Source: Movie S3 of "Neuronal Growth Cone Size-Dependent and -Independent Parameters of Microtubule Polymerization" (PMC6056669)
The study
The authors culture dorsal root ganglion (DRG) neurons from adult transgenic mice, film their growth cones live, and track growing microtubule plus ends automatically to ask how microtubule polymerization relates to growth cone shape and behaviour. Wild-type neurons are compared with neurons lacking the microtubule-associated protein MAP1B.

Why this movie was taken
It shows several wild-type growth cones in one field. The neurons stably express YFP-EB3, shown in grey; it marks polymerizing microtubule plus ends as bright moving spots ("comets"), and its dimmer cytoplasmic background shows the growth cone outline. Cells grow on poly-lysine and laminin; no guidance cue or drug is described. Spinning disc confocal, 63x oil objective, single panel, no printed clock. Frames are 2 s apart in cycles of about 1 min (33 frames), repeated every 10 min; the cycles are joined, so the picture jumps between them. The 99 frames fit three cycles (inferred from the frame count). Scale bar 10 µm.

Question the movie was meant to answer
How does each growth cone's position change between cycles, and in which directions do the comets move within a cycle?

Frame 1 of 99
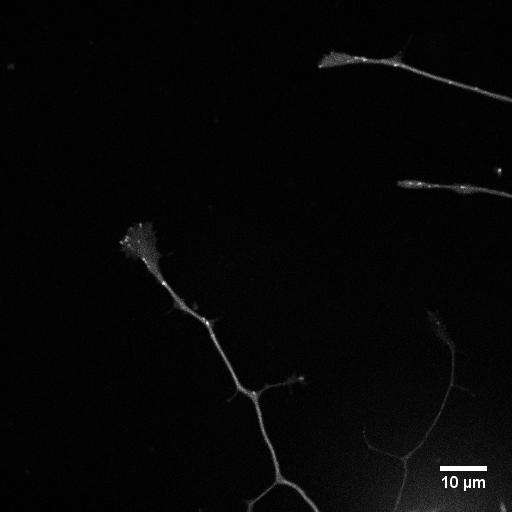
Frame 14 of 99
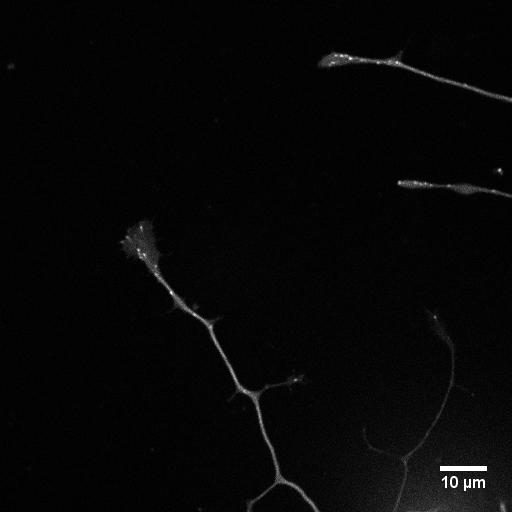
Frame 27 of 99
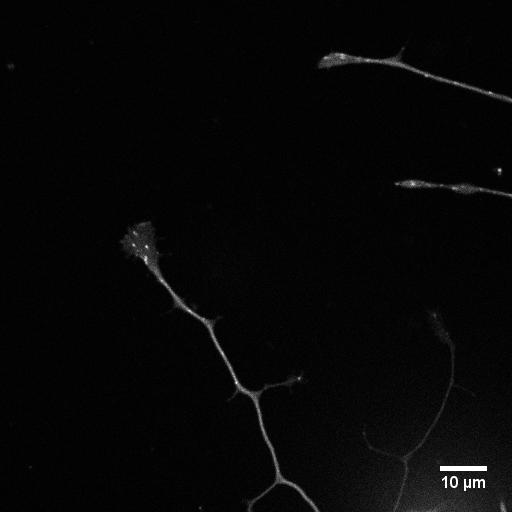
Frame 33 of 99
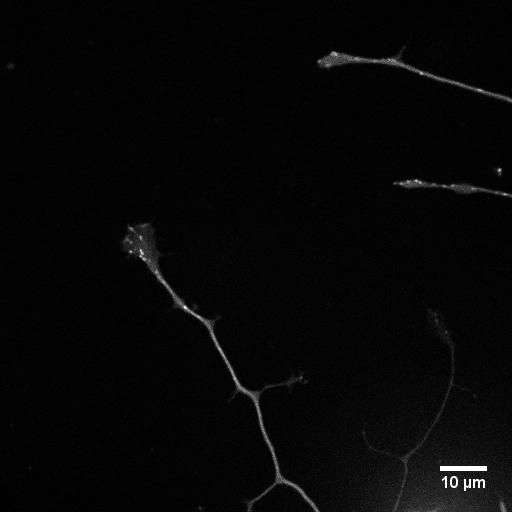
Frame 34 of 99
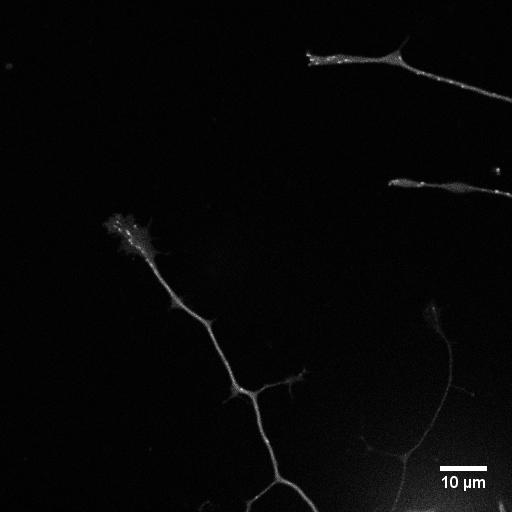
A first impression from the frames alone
Collateral branches receive growing microtubules but stay the same length while every leading tip advances. Seen: comets reach or appear at the ends of both collaterals in more than one cycle, often stay several seconds and fade. Neither collateral clearly lengthens over the roughly 20 min inferred, while all four main tips advance. Inference: microtubule arrival is not the limiting step in these branches. They may lack actin or adhesion permissiveness, or lose a competition with the leading tip for material. Their ends could be held in a standby state, supplied but not extended.

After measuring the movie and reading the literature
One side branch gets microtubules but barely lengthens
In one cultured sensory neuron, one side branch received growing microtubules about as often, for its width, as leading tips in the same field, yet it barely lengthened over about 20 minutes while all four leading tips advanced about 4 to 8 micrometres.

Microtubule entry is required for an axonal filopodium to become a branch (PMC8899016). The first reader proposed that collaterals here are supplied with growing microtubules yet do not lengthen. The tests of cause, stopping the leading tip or labelling actin and adhesion, cannot be run on these files. What can be checked is the contrast itself, and it holds cleanly in 1 of 4 side processes.

The movie joins three cycles (jumps at 33/34 and 66/67). After correcting about 3 pixels of drift, all 4 of 4 leading tips advance, by about 4 to 8 µm. The side branch of the main axon goes from 9.9 to 10.6 and back to 10.3 µm. The dim axon's right thin branch stays near 4.9 µm. Two others go against 'same length': the dim left collateral's bright core shortens by about 1.6 µm while a faint thread comes and goes, and a short stub on the main axon gains about 1 µm.

On the main side branch the comets are real: they move outward in kymographs and persist between frames (autocorrelation 0.62-0.81 against 0.02-0.05 for debris). Strict arrivals per µm of tip width are 1.3-2.0 per cycle, against 0.4-2.7 in the advancing tips. Counting only tracks that moved at least 1 µm gives 0.9 against 0.6-1.3. Against this, 3 of its 7 strict tracks hardly moved, and in absolute number it receives fewer comets than the two best-supplied tips. The right thin branch has a parked, flickering end spot, and no arriving comet is shown.

The simplest reading is a small growth cone in an ordinary pause. This fits the source paper's main conclusion that polymerization does not differ between extending and retracting cones of equal size (Fig. 6), and that small cones retract more often. Stalling of one branch while a sibling extends is also in print (PMC3911915). I opened Figs 1 and 6, S2 and S8; Figs 2-5 and the other supplement pages were not opened. A word search found no passage on collaterals.

Seen: one branch, comets arriving, little net length change. Untested: what limits it. A held 'standby' state cannot be told from a pause in three one-minute windows. The other two movies cannot test it. What is left as new is one example in a side branch of a known uncoupling; interest is low.

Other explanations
1. Lower supply in branches. Per width, against for A; in absolute number A does receive fewer than D and E, so total supply is not excluded. Likelihood 0.15 for A. For B about 0.5: no arriving comet is proven.

2. Ordinary intermittent pausing, nothing special to collaterals. Fits A going +0.7 then -0.3 µm, C remodelling and A2 gaining. This is the preferred reading; not separable from a held state in 20 min.

3. Competition with the leading tip for material. Modelled for sibling neurites (PMC3911915). Untested here. Likelihood 0.15.

4. A 'standby' state held by a missing local factor. No evidence beyond rival 2; A2's gain and C's shrinkage speak against a general rule. Likelihood 0.06.

5. Artefact of drift, splices or compression. Drift corrected; ringing is visible round bright spots, but A's spots persist and move. Below 0.05 for A. For B, a flickering static end bulb is the best reading, about 0.7.

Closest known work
Nearest: PMC6056669 (source; opened in parts). Same: microtubule polymerization does not separate extending from retracting growth cones. Differs: no collateral branches and no stationary class described in the parts read. Left as new: only one worked example in a side branch.

PMC3911915 (opened, passages): states one axon branch can stall or retract while another branch of the same axon extends; models tubulin competition. Same sibling contrast; no comets.

PMC12876149 (opened, passages): EB3 activity in a retinal neuron that does not extend neurites. Same uncoupling; not a branch.

PMC8899016 (opened, passages): microtubule plus tip entry into a filopodium is required for maturing into a branch; comets in DRG axons.

PMC8440873 (opened, passages): review; protrusion alone does not make a mature branch.

PMC6133550 (abstract; text search in a check returned only references): branch growth separable from branch formation in sensory neurons.

PMC2474798 (Hutchins and Kalil 2008): title only, could not be opened; a lead.

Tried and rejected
Spot counts with a low, noise-based threshold: rejected, since ringing and static structure gave spots in nearly every frame of every tip. Threshold 5 tracks: a check only; many had zero displacement for 64 s. Treating the B end spot as a comet: rejected by low autocorrelation. Generalizing to all collaterals: rejected, since B lacks proven comets, C shrinks and remodels, and A2 gains about 1 µm. Testing in Movies S1 and S2: they hold no branch followed across cycles.

